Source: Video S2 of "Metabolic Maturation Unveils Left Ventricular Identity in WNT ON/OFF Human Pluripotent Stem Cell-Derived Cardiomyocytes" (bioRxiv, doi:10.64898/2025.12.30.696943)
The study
The authors differentiate human pluripotent stem cells in flat (2D) culture towards cardiomyocytes by switching WNT signalling on with the GSK-3β inhibitor CHIR99021 (CHIR) for the first 24 h, then inhibiting WNT with IWP2 from day 3 to day 5. They ask how the CHIR dose affects the differentiation and which cardiac cell types form.

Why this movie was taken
It belongs to a set of three comparing day 14 cultures started with 6, 9 or 12 µM CHIR; this one is 9 µM. The cells are probably the FN2.1 human induced pluripotent stem cell line used for the dose tests, but the caption does not name it. The view is greyscale transmitted light, with no fluorescent marker, in a single panel with black borders. The first and last frames show different fields, so the file probably joins several clips. Frame interval, real duration and scale are not given; no clock or scale bar is visible in the supplied frames.

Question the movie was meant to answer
Is there any spontaneous movement in these day 14 cultures, and if so, where and over how large an area?

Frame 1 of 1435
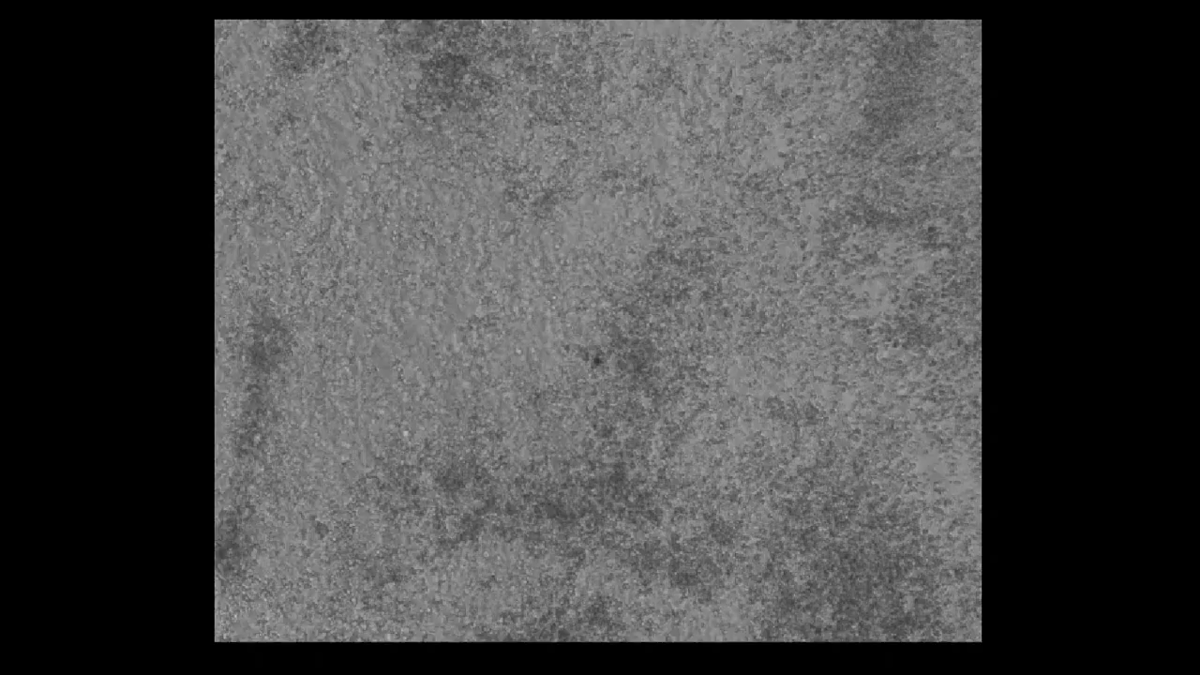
By day 14 these pluripotent-derived cells have grown into a confluent, uneven layer, with dense, probably multilayered patches merging into thinner, smoother areas where fewer cells scatter the transmitted light. The early CHIR pulse blocks GSK-3β, so β-catenin accumulates and pushes the cells toward mesoderm; in other work, the dose biases which mesoderm forms, and IWP2 then stops WNT secretion so that cardiac progenitors can emerge. Any cardiomyocytes present would contract when an action potential opens L-type calcium channels, calcium-triggered release from the sarcoplasmic reticulum follows, and calcium binding to troponin lets myosin pull on actin. Immature cardiomyocytes often fire spontaneously, and gap junctions can spread that excitation so a whole sheet shortens together, dragging passive neighbours with it.

The movie therefore tests whether 9 µM CHIR yielded working, electrically coupled muscle, and how far each beat reaches. A single frame cannot show contraction, and without a marker the dense patches cannot be called cardiomyocytes; they could equally be piled-up stromal or other non-cardiac cells. What it does show is a nearly continuous layer with no large cell-free gap, so the physical contact needed for widespread coupling is plausible, though coupling itself is unproven.

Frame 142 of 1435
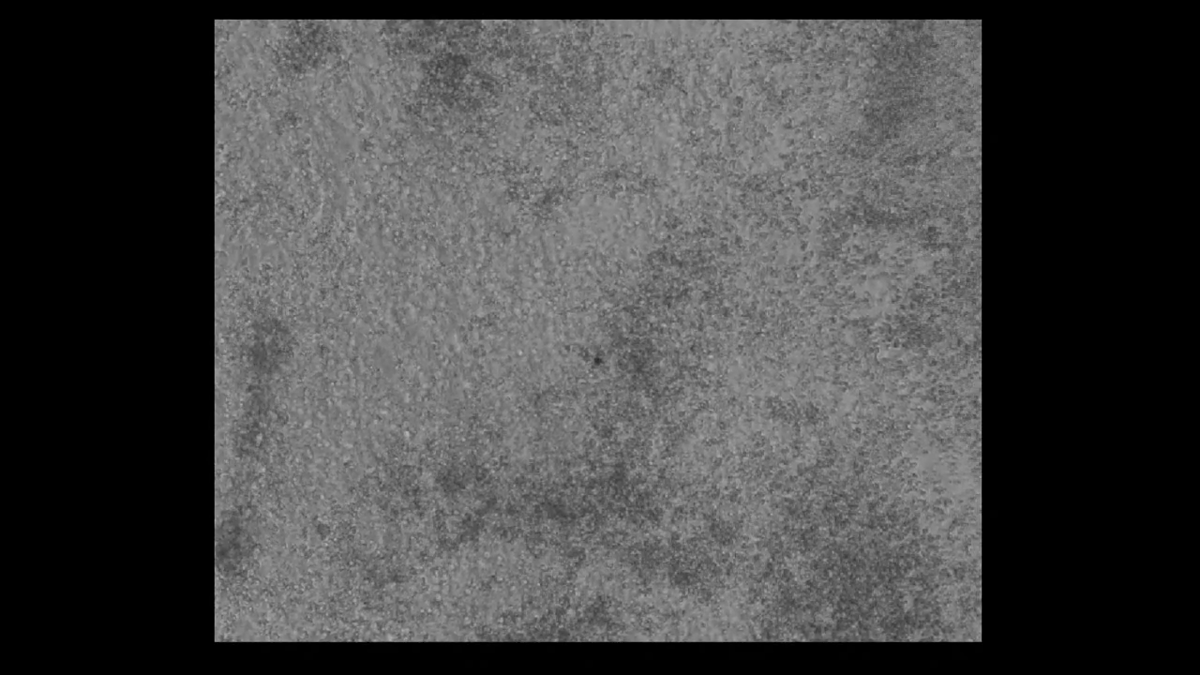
The cell layer is beating. Cells over nearly the whole field jerk a short way and spring back about every 19 frames, seven times in this interval, and each beat repeats the same pattern. The excursion is small, typically about a third of the spacing between neighbouring cells, so landmarks such as the dense patches and the small dark clump keep their overall arrangement. Neighbouring regions move by different amounts, and one dense patch at the field's margin stays almost still, so the tissue is straining rather than the whole view shaking.

Such a regular rhythm fits cardiomyocytes that fire on their own: calcium lets myosin shorten the sarcomeres, then clearance of calcium lets the attached, elastic sheet recoil. The smoother, thinner side moves most. Either muscle lies there, or thin tissue is simply easier to drag; movement alone cannot say which cells are active and which are passengers. The shared rhythm suggests one pacemaker region exciting cells through gap junctions, though mechanical pulling would add to it. If the file plays at 30 frames per second, which is not stated, the rate is about 94 beats per minute.

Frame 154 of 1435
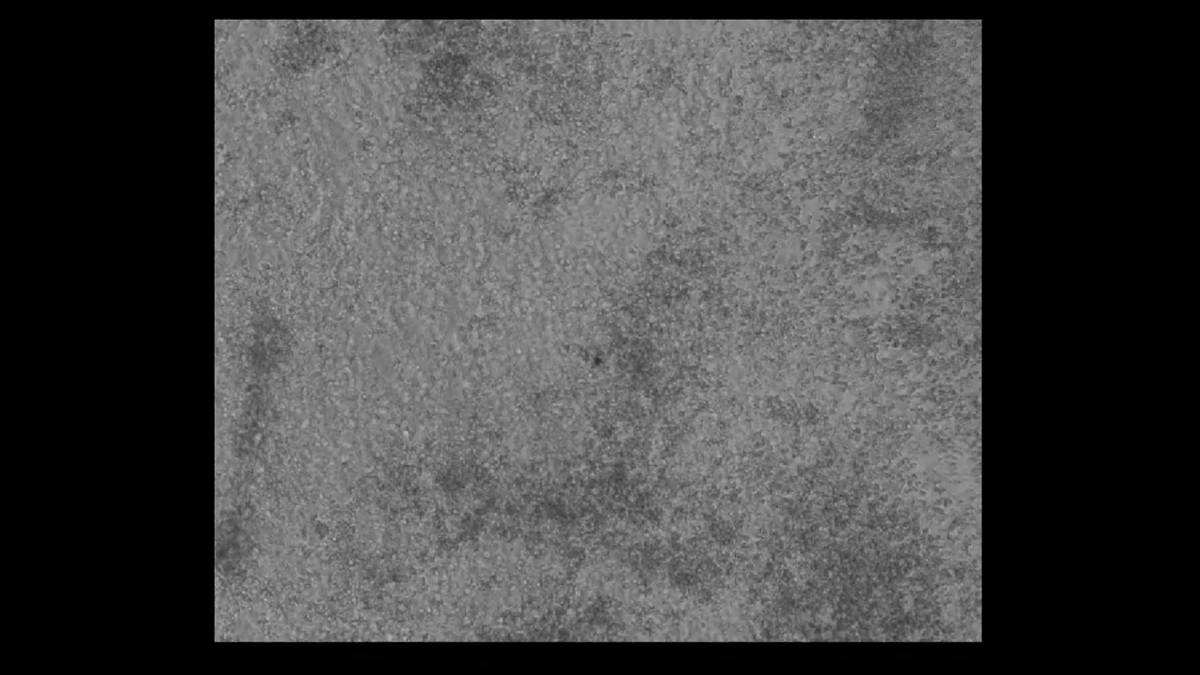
The cell layer goes on beating through a brief darkening of the field. Partway through the interval cells across most of the layer make one quick movement and begin to relax, with the same pattern as the earlier beats and at the expected time, so the pacemaking cells have not changed their rhythm.

The dimming is a separate event. It is strongest on the side with the patchy, thinner cells and is gone within a few frames, whereas the earlier beats came and went without any such darkening. Light falling on the culture was therefore probably interrupted for a moment, perhaps by something passing in front of the lamp; the muscle did not cause it. The dense patches, the smooth gaps and the small dark clump return to where they began, as expected of an elastic, attached sheet that is stretched only slightly by each twitch.

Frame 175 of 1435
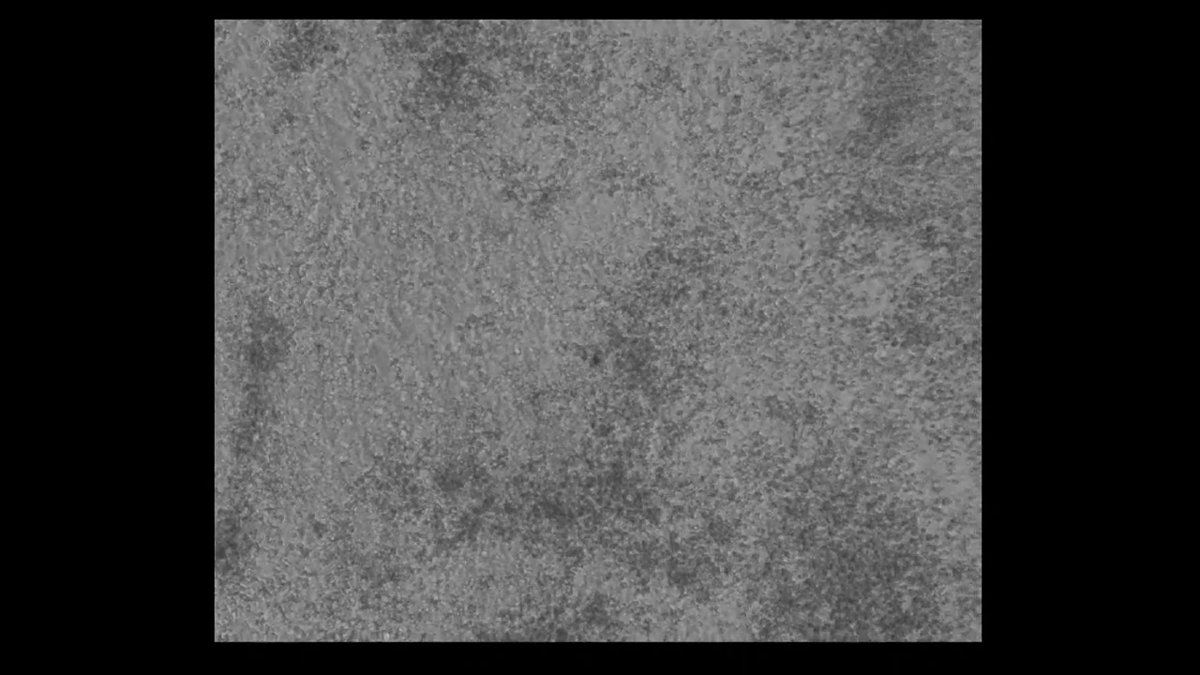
The cells beat once more, with the same pattern and spacing in time as before: a quick movement over most of the layer late in the interval, after a quieter phase. The rhythm is thus steady enough to predict, which favours regular spontaneous firing in coupled cardiomyocytes over irregular twitching of scattered cells.

The change in cell contrast seen across the layer is something else. Bright, rounded highlights fade, dark cell outlines become more distinct, and this persists after the twitch is over. A beat reverses as calcium is pumped back into the sarcoplasmic reticulum, so a lasting change more likely reflects refocusing at a different depth of an uneven sheet. At the very end all landmarks begin to slip together, which is movement of the view. Contraction here shows itself by repeated small differences in movement between regions, not by a change in texture.

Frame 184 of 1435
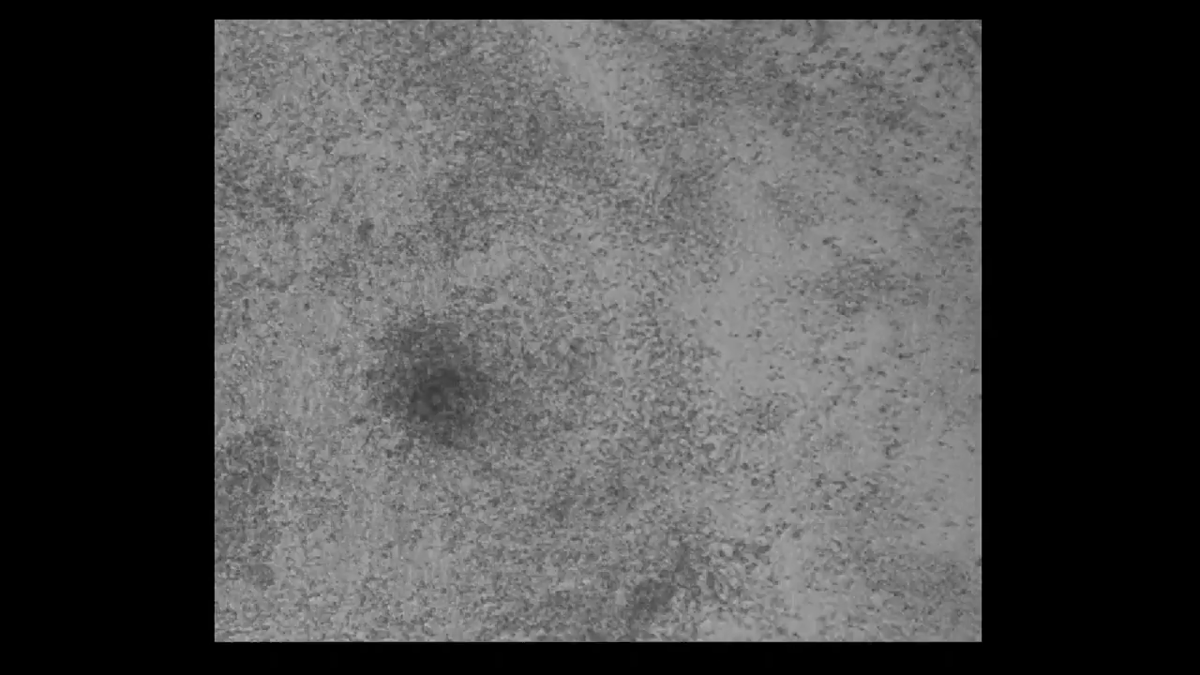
The cells have not produced the large movement seen here: the viewpoint travels to another part of the culture. The dense mound and the pale strip of thin layer beside it shift together, keeping their spacing, and are still moving at the end. Each beat in the earlier field moved cells by less than one cell spacing, so this shift is far too large to be muscle, and it hides any twitch that falls within it.

The new field shows how uneven the day 14 tissue is. Cells have piled into a compact mound, thick enough to block much of the light, with a graded margin into the surrounding layer; farther away, the layer thins to a smooth region with scattered dark cells. Uneven proliferation, or cells drawing together by actomyosin tension, could build such a mound, and it need not be cardiac. Whether it shares the earlier rhythm can be judged only once the view holds still.

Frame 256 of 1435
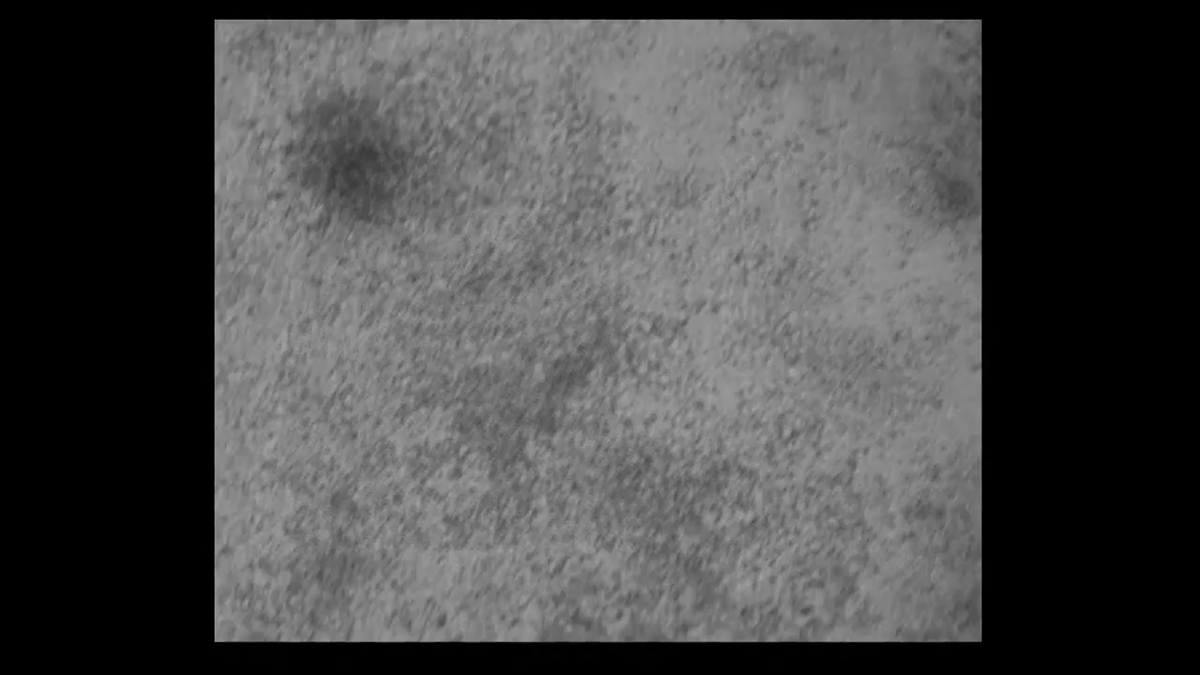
The beat is confined to one side of this field. Tissue around the mound, and most of all beyond it, jerks and recoils about every 19 frames, the same rhythm as in the first field. The mound itself moves much less. The thin strip of layer with scattered cells, the elongated dense ridge and the smaller clump across the strip stay essentially still while the view is steady.

This gives a built-in comparison: cells on one side move rhythmically while those on the other do not, so the motion comes from the tissue and not from the microscope. The active muscle probably lies beside or under the mound and mostly past the field's edge, with movement fading as it is passed through attached tissue. The still side may lack cardiomyocytes, or hold cells too firmly attached or too few to move. The mound's small excursion does not make it non-cardiac, since thick, anchored tissue is harder to deform, but piling up is clearly not needed for strong beating. At the end all landmarks streak the same way as the viewpoint moves on.

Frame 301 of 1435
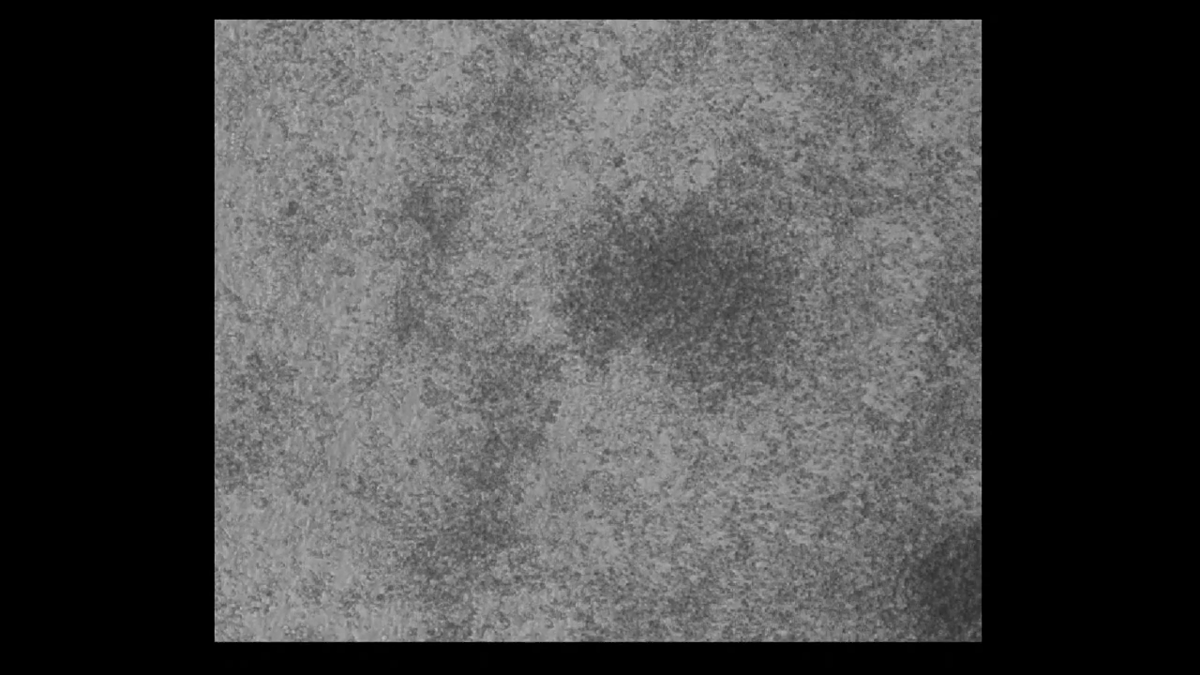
The cells come to rest in view in a new part of the culture, and a beat follows. The broad dense patch and the band beside it first move together, spacing kept, because the viewpoint is travelling. The layer then stays almost motionless for several sampled moments until, near the end, cells across much of it make one quick, small movement of differing size from place to place. The stillness before a sudden twitch is what a sheet should show in the pause between action potentials. The slight brightening at about the same time is more likely a change in exposure, since it lasts.

This patch is wider than the earlier mound but blocks less light, and granular cell texture remains visible through it, so it is probably a few cell layers that grade into the surrounding sheet. Its ragged margin shifts less than the tissue beyond the dense band, so the source of pull is probably not the patch itself. One beat in a short still view cannot settle that.

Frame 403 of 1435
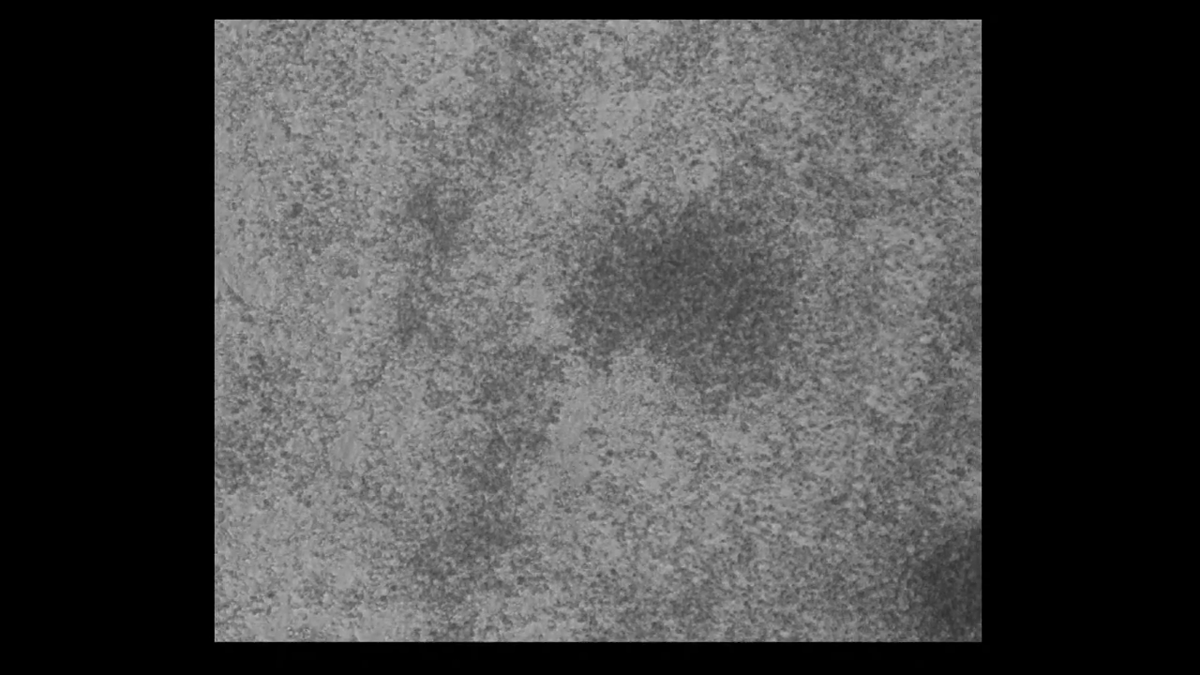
The layer beats regularly here, about five times in this still view, again about every 19 frames. The movement is weak, typically a fifth of a cell spacing, and is graded: cells beyond the dense band move most, the broad patch moves two to four times less, and the dark mound at the edge of the field hardly moves.

Cardiomyocytes beyond the band are therefore the likeliest source, pulling on neighbours whose movement shrinks with distance or with stiffness. The broad patch may be passive tissue being dragged, or muscle held back by its own thickness and attachment; label-free movement cannot tell these apart. The earlier impression that dense tissue should beat hardest is not supported, since the densest areas move least in this field as they did around the first mound. The unchanged period means this area is probably driven at the same rate as the others, by one pacemaker or by several that have entrained one another. Only at the very end do all landmarks begin to slip the same way, which is the viewpoint starting to move rather than a contraction.

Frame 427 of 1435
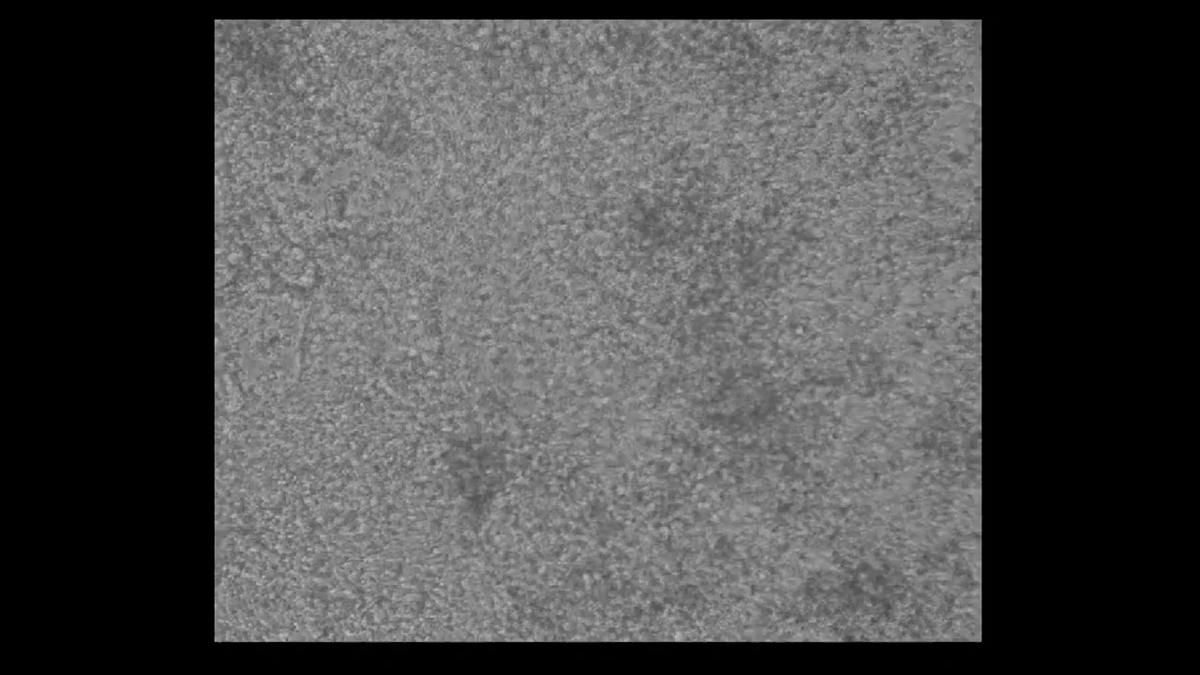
The viewpoint is travelling again, so any beat of the cells cannot be separated from the travel here. The broad patch and dense band first drift together with their spacing kept, then leave the field faster while cells streak along the direction of travel. Muscle shortening would change those spacings, as the small rhythmic strains in the previous field did.

The tissue arriving in view is a more even, continuous sheet with only small, faint clumps. Cells have probably stacked less here, though softer focus may also hide relief. Near one edge, a few rounded outlines and a narrow ridge suggest local folding or cells rising from the layer; neither identifies cardiac muscle. Cardiomyocytes in a flatter sheet could deform it more readily than a thick mound, but residual streaking means beating cannot be judged until the view settles.

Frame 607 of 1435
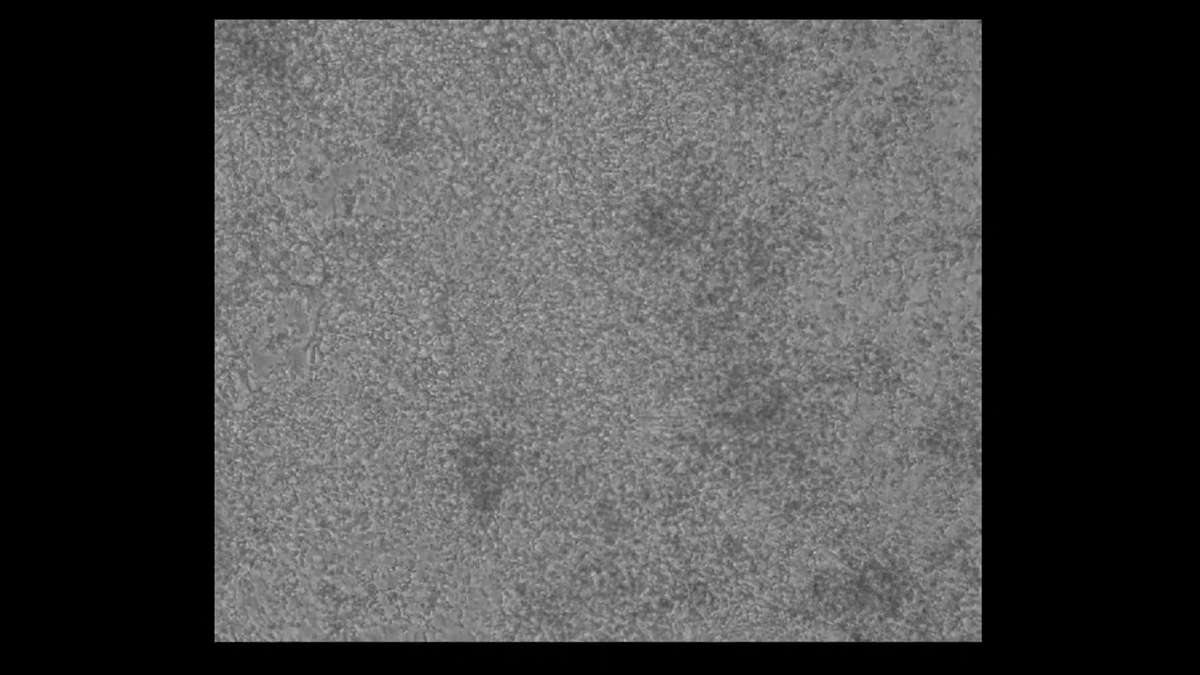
The flat sheet beats strongly and steadily, nine times in this long still view and about every 19 frames. Nearly the whole field moves, typically by half a cell spacing, but the thin, granular sheet beside the wedge-shaped clump moves most, by more than one cell spacing. In the quick phase of each beat, which is probably shortening, this sheet is drawn toward the clump: tissue bunches by a few per cent next to it and stretches by a similar amount on the far side. Other parts of the sheet move less or in different directions, and the region near the small smooth pocket moves much less.

This is the mark of local contraction. Cardiomyocytes near the clump probably shorten and pull in neighbours, whose passive stretch stores energy for the recoil. The flatter tissue does move more than the thick mounds, as I suggested, either because more of it is muscle or because less tissue resists. With sharper focus, the narrow ridge proves to border a smooth pocket where cells are probably thin and spread out, perhaps stromal, or the pocket may be a small opening. Its neighbours shift only slightly with each beat.

